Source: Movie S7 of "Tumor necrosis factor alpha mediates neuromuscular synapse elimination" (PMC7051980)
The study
The authors study how motor axons that share one muscle cell are refined during development of the neuromuscular junction, and test what the cytokine TNFα does in it, using mice and a motoneuron-muscle coculture.

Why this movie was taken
It shows the basic coculture test, with muscle cells that contain TNFα (wild type, according to the matching figure text). Motoneurons from E13.5 rat spinal cord were grown on differentiated primary mouse muscle cells. One motoneuron expresses the light-gated channel ChR2-mCherry (red); another expresses YFP (green) and no ChR2. Both colours show neuron shape, not activity; yellow is overlap. The muscle cell is not labelled. Pulsed blue light (about 470 nm, 2 Hz, 5 ms pulses, 10 pulses per trial, 60 s interval) was applied to the soma of the ChR2 neuron to make it fire; the distal parts of the axons are filmed. Single panel, confocal maximum projection of a z-stack (1 µm steps), one image every 10 min, 7 frames. No clock or scale bar is visible in the frames seen.

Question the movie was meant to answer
How does each of the two axons behave over time after the ChR2 neuron is stimulated, and do they differ?

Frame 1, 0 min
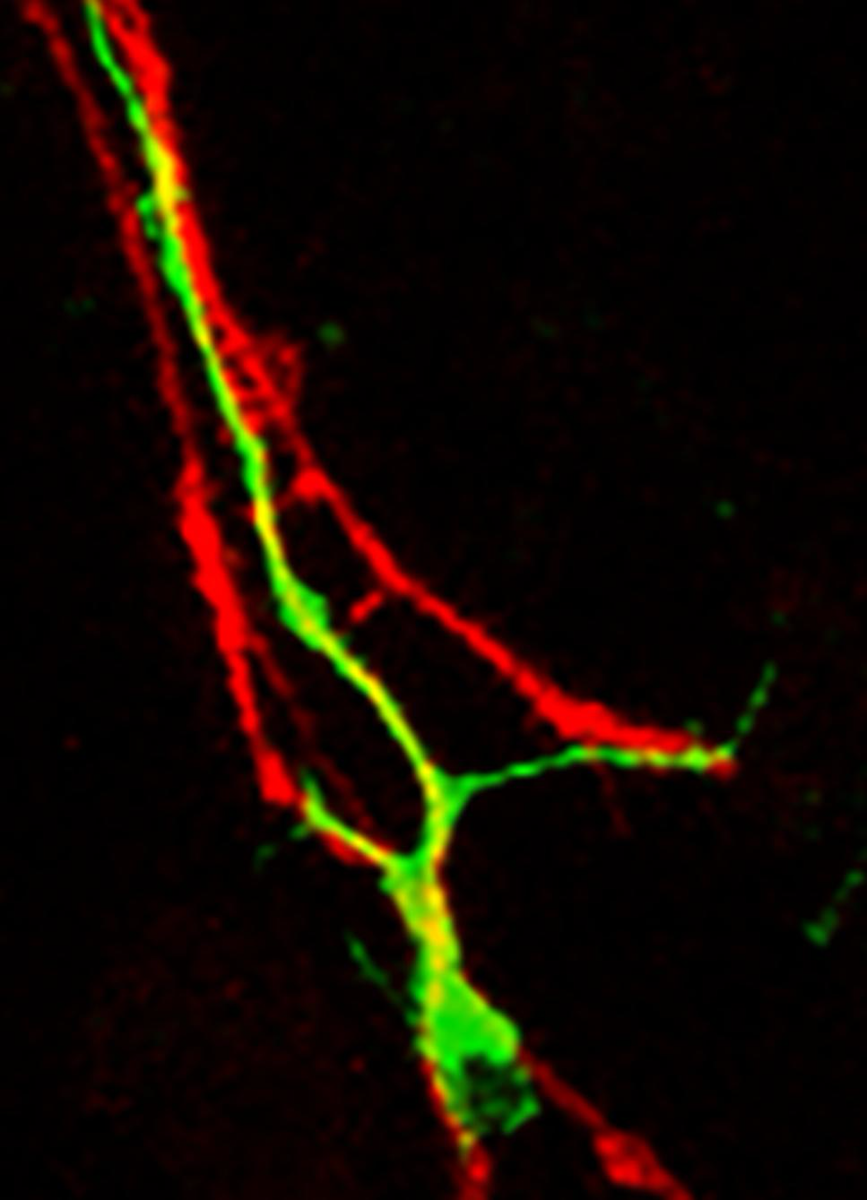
Two motor axons are sharing target territory on a muscle cell, which is unlabelled and so invisible here. In developing muscle, each fibre first receives several motor axons that release acetylcholine onto it. Over the following days to weeks all but one withdraw, and their relative activity biases the outcome, probably in part through signals from the muscle. This culture reduces that contest to two identifiable inputs. Light pulses at its soma make the ChR2-mCherry neuron fire, while the YFP neuron lacks the channel and serves as the unstimulated neighbour. The muscle can make TNFα, the candidate signal, but neither label reports TNFα, firing or transmission.

At this starting point both axons are extended and intermingled. The YFP axon is a continuous, thin shaft with two side branches, and it ends in a broad swelling with fine processes nearby, probably a growth cone or immature terminal. The ChR2-mCherry axon is more widely branched: its thick, varicose processes flank the YFP shaft, meet both YFP side branches and continue beyond the YFP swelling. Their signals overlap along much of the shaft, which suggests close apposition, although a projection cannot prove contact or a synapse. Neither arbor shows widespread fragmentation, so this is the baseline for judging later growth or retraction.

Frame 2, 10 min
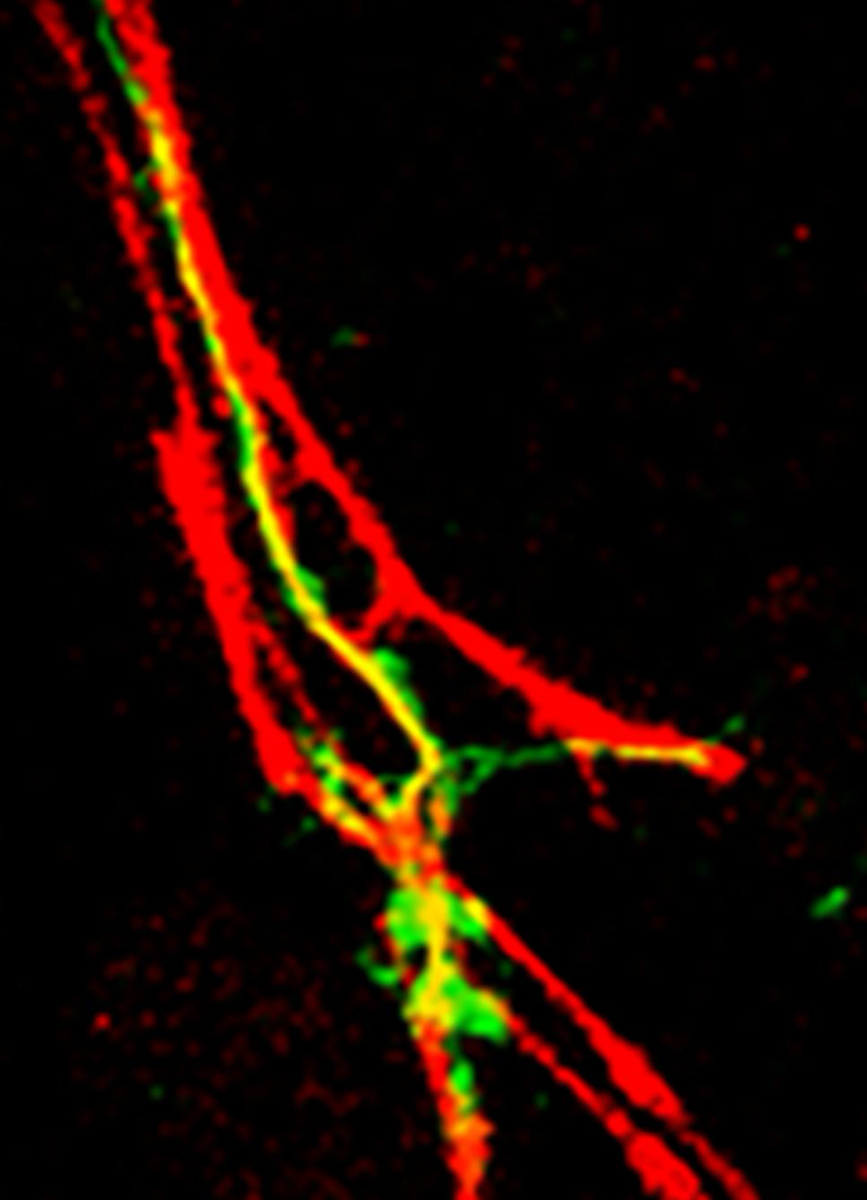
The YFP axon has drawn in the fine tip of its longer side branch while its main shaft stays connected. At 0 min a beaded thread ran on past the end of the outer ChR2-mCherry process; it is now shorter, with one clear bead. Actin-driven remodelling can do this within ten minutes. The rest of the branch is dimmer but still reaches that process. The main ending now looks split into two lobes, yet each lobe has a similar side bulge with an oblique ChR2-mCherry process leaving it, and both labels repeat at nearly the same offset. The ending was therefore probably recorded twice as it moved during the z-stack, and the frayed branch bases may have the same origin. A YFP tail still follows the straight ChR2-mCherry process beyond the ending, so retreat of the terminal is not shown.

The ChR2-mCherry axon holds its territory. Three long processes seem to pass the YFP terminal where there were two, but the extra one runs parallel to its neighbour with a matching swelling, so it is probably a second image of it and not growth. The apparent thickening comes with brighter mCherry signal and background speckle, so it is weak evidence too. A muscle twitch could have moved the axons, but the muscle is unlabelled, and nothing here ties the changes to firing or TNFα.

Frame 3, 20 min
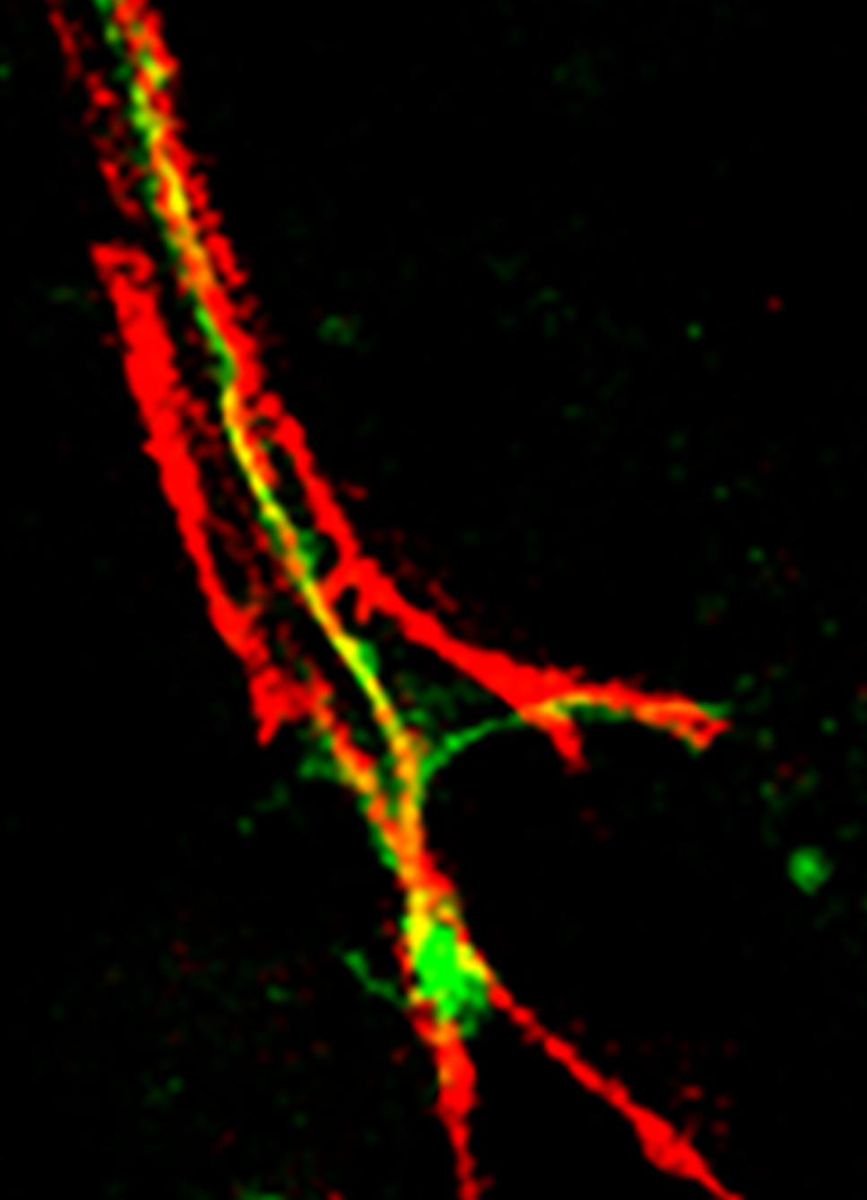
The YFP axon has drawn its ending into a more compact form than at 0 min, and this is the first plausible sign of retreat. Its dense part reaches about a fifth less far beyond the side-branch point than at 0 min, the lacy margin is gone, and only faint YFP remains where a tail ran along the ChR2-mCherry process. Actin contraction and membrane retrieval could gather a terminal this quickly, while the intact shaft argues against axon breakdown. The single swelling supports reading the two lobes at 10 min as a movement effect. The response is local: the side branch to the outer ChR2-mCherry process still reaches about as far and is smooth and continuous, while the opposite branch is patchy.

The ChR2-mCherry axon again shows two long processes beyond the YFP ending, so the third one at 10 min was not lasting growth. Its outer process is unbroken. On the opposite flank, however, the proximal stretch of its other long process, continuous at 10 min, has become stippled, and the thick part below it starts abruptly. That stretch was already the dimmer one, so thinning and lost signal are both possible. Both inputs are changing, and the cause is not shown.

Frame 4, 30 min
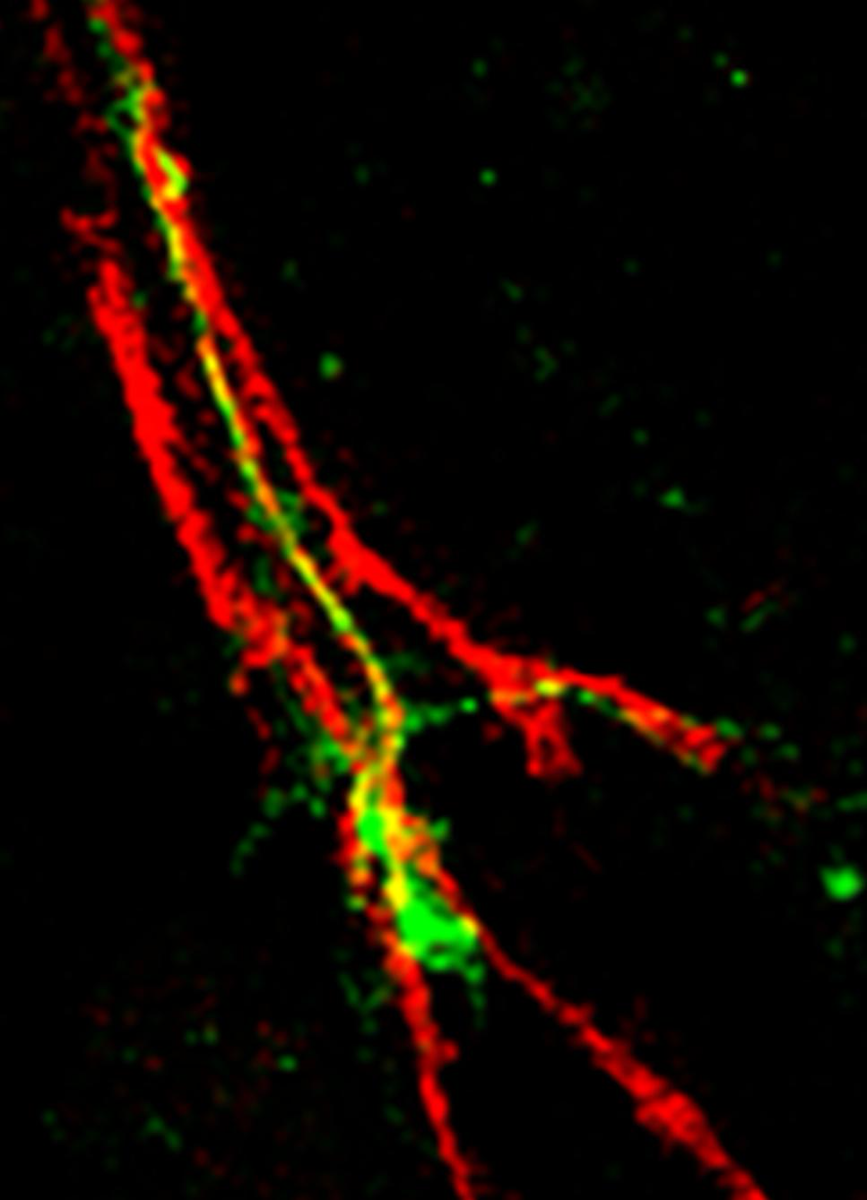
The YFP axon's side branch is losing visible continuity: the smooth link seen at 20 min is now a short, beaded stub, a gap, then separate YFP patches along the outer ChR2-mCherry process. Beading suggests cytoplasm gathering into varicosities as the neurite between them thins, perhaps before it retracts or sheds fragments. A bridge too thin to detect would look the same, so severing is not established.

The YFP main ending has not clearly retreated. It sits further back, but the branch points of both axons shifted the same way, while separate YFP-bright bodies beside the axons did not follow. Tension along the two axons, or muscle movement beneath them, is therefore likelier than withdrawal of this ending alone. A second lobe lies just behind the main swelling, whose edge again bears fine processes; this weakens my 20 min reading of compaction as retreat.

The ChR2-mCherry axon keeps its two long distal processes, and its short spur has splayed into a small fork. The proximal stretch of its opposite flanking process is now interrupted, so loss of continuity is not confined to the YFP axon, although the YFP side branch shows it most clearly.

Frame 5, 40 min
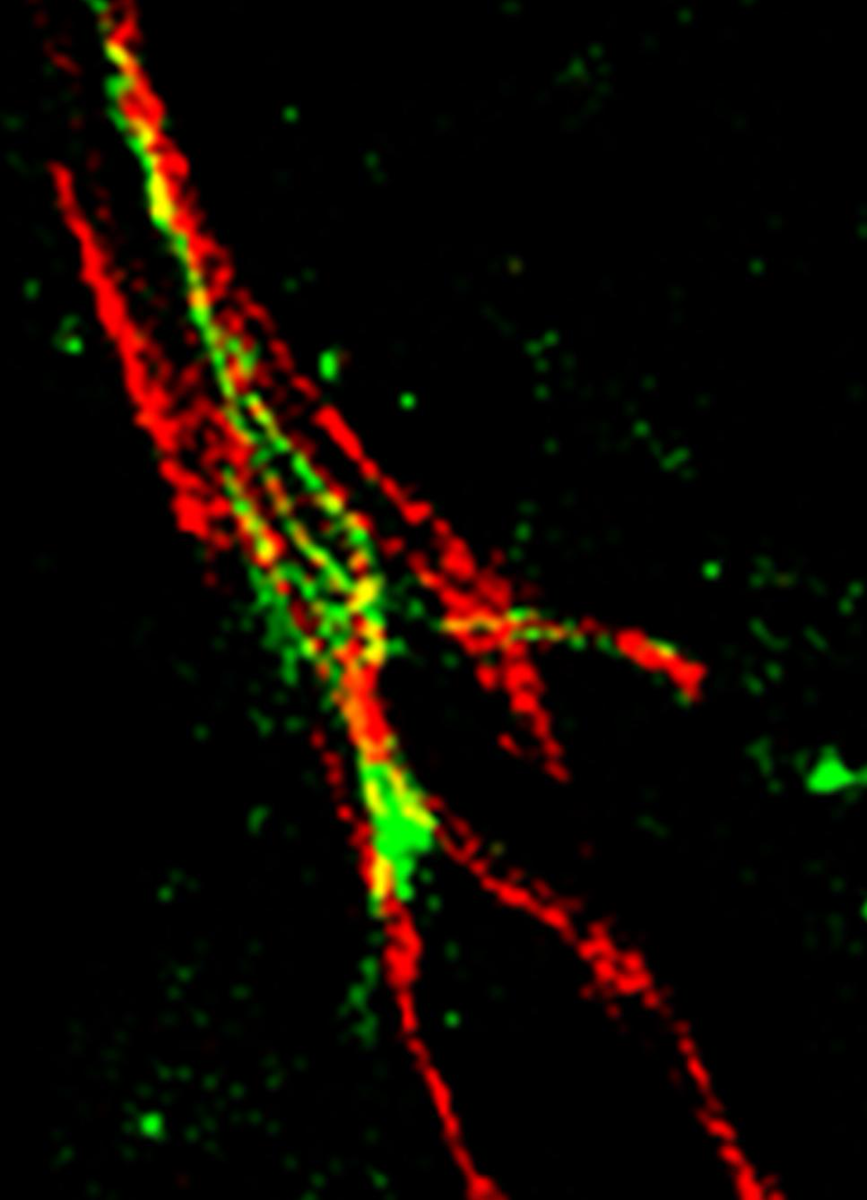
The YFP axon's side branch stays poorly connected. The beaded stub of 30 min has dimmed to faint dots beside the shaft, while fine YFP strands remain along the outer ChR2-mCherry process. The link is dimmer but no more interrupted than before, and it spans less distance because the outer process now lies closer to the YFP shaft. Local withdrawal or separation remains possible. At mouse junctions, losing axons do shed cytoplasm locally (PMC3383738), but a very thin bridge would look the same.

The YFP main ending remains a dense swelling. It sits further back, but nearby axon landmarks and a YFP-bright body beside them moved the same way, while a body near the proximal shaft stayed put. The distal region probably shifted as a whole, so the axon has not clearly retracted. Its single shaft now appears as several parallel strands. Real splitting is possible, but mCherry is ragged too, so movement during the z-stack could explain both.

The ChR2-mCherry axon keeps both long distal processes. Its spur is longer because the base moved back while the tip stayed in place, so this is not clear growth. Its outer process is thinner and patchier, and the proximal stretch of the opposite flanking process is almost invisible, so the stimulated axon is also losing visible continuity in places.

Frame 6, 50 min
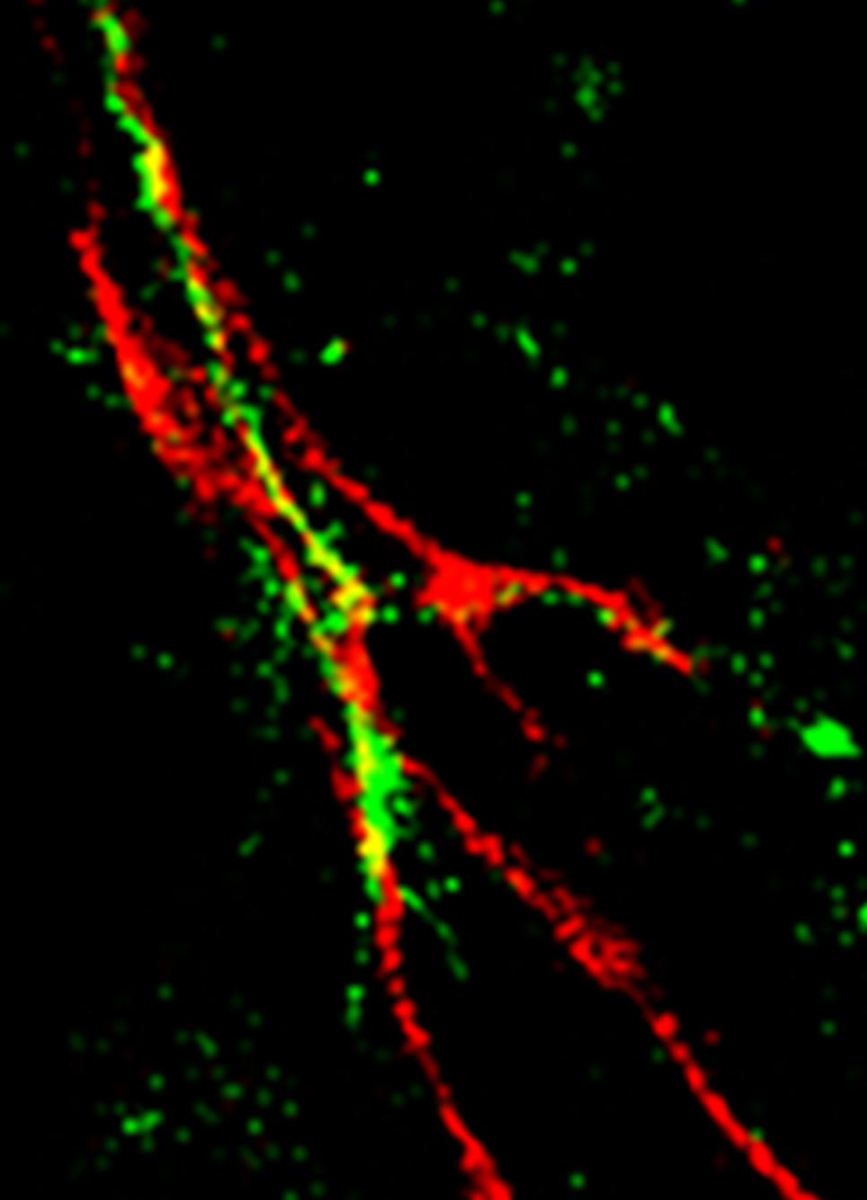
The YFP axon's side branches look increasingly broken while its main path survives. The branch toward the outer ChR2-mCherry process is now a row of separate dots, and the fine strands along that process have mostly become isolated patches. The opposite branch has also broken into scattered puncta. This fits local beading and fragmentation, perhaps with membrane left behind as the branches withdraw. Two things limit that reading: YFP puncta away from both axons have become more common too, and threads too thin to detect could still join the dots.

The YFP main ending is narrower, but it reaches as far beyond its branch point as at 40 min and a fine oblique process now extends past it, so it is still remodelling and has not retreated. Its shaft is a single strand again, so the parallel strands at 40 min were probably a movement effect.

The ChR2-mCherry axon keeps both long processes, although one is beaded along its length. Its outer process is continuous again through a filled branch point, so the thinning at 40 min did not last. Its spur is thinner and no longer advancing, and the proximal stretch of its opposite flanking process remains almost undetectable. Distal side-branch stability still separates the inputs best; TNFα's role remains untested here.

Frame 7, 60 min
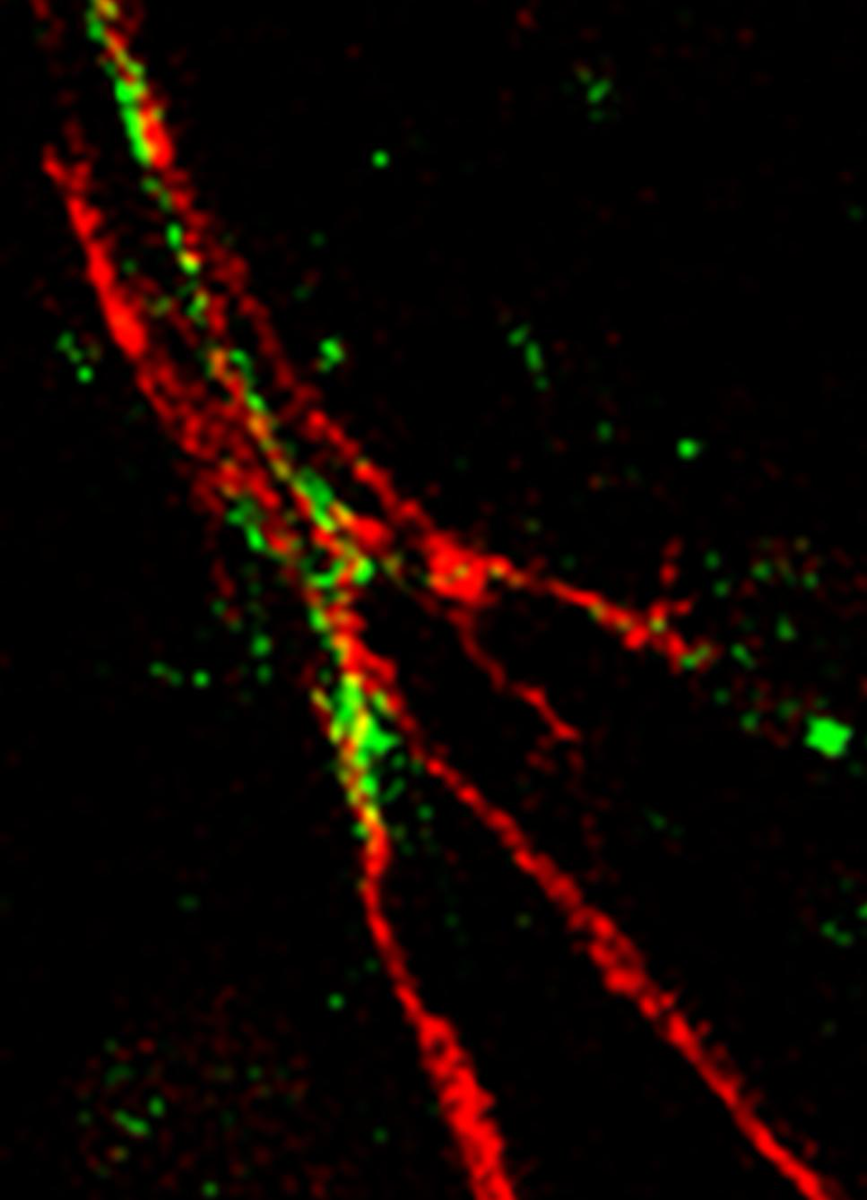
The YFP axon ends the hour with a smaller visible arbor: its side branches survive only as sparse remnants, and its main ending is now thinning too. Nearly half of the path of the branch along the outer ChR2-mCherry process now has almost no signal, a clear increase since 50 min. The ending is narrower and split into strands, and the fine process beyond it is barely detectable. It reaches just under a tenth less far past its own branch point, no more than dimming could produce, so late retraction is not established. The shaft is now patchy, but YFP background specks also faded and mCherry is ragged, so focus or bleaching could contribute; axon breakage is not established.

The ChR2-mCherry axon keeps both long processes. Its spur is more continuous and longer, but mainly because its base moved back while the tip stayed nearly in place, so an anchored, stretched spur fits better than advance. The proximal stretch of its opposite flanking process is still mostly lost.

The stimulated axon thus keeps its distal territory while its unstimulated neighbour loses branches, as expected if activity favours one input. One pair, with no TNFα-deficient or unstimulated control here, cannot show that firing or muscle TNFα caused the difference.

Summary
Developing muscle cells first receive several motor axons, which compete until one remains; their activity and muscle signals bias the result. Here a stimulated ChR2-mCherry axon and an unstimulated YFP axon lie closely apposed on an unlabelled muscle cell. At 0 min the YFP axon has two side branches and a broad ending. By 10 min the fine tip of its longer branch has shortened, and by 20 min its ending is compact. The branch toward the outer ChR2-mCherry process goes from smooth (20 min) to a stub and gap (30 min) to dots (50 min), and by 60 min nearly half of its path has almost no signal. The opposite branch also becomes puncta. Local withdrawal or fragmentation is likely.

The ChR2-mCherry axon keeps two long processes beyond the YFP ending throughout. A third at 10 min, and the two-lobed YFP ending then, are probably double images from movement during the z-stack. The stimulated axon is not unchanged: the proximal stretch of its flanking process, on the side away from the spur, turns stippled at 20 min and is almost invisible from 40 min. Relative to its branch point, the YFP ending shortens by about a fifth by 20 min and then changes little.

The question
The axons do differ. The unstimulated YFP axon loses visible side branches and its ending shrinks, while the stimulated ChR2-mCherry axon remodels but keeps its distal territory. Comparing 0 and 20 min with 30, 50 and 60 min shows this best. The movie answers partly. Branch loss is the firmest result, though YFP puncta off the axons increase until 50 min and the YFP shaft dims at 60 min, so some beading may be weak signal. Retraction of the main YFP axon is uncertain: most of its ending's proximal movement is shared by its own branch point. Growth of the stimulated axon is not established. In the companion culture of Movie S8 the YFP axon breaks between bulbs and its continuous end retreats, a clearer withdrawal; in Movie S9, with TNFα-deficient muscle, the YFP axon stays continuous. These single examples agree with a role for TNFα, but one pair here, without an unstimulated control, cannot show that firing or muscle TNFα caused the difference.

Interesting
1. Both axons' branch points move proximally together. From 50 to 60 min they move while nearby YFP-bright bodies barely do, which suggests axonal tension or adhesion between the axons as well as muscle movement. Confidence is moderate. Label the muscle and add fiducial beads, then cut one axon by laser and see whether the other recoils.

2. The ChR2-mCherry spur lengthens from 30 to 60 min mainly because its base moves back while its tip stays nearly in place. An anchored tip may be stretching the spur. Confidence is moderate. Track the tip against labelled acetylcholine receptors and image its actin.

3. YFP patches remain along the outer ChR2-mCherry process at 60 min, after the visible bridge is lost. They could be shed membrane, material taken up by another cell, or a still-connected thread. Confidence is low. Photobleach the patches to test for connection to the parent axon, then use correlative electron microscopy to see which cell contains them.

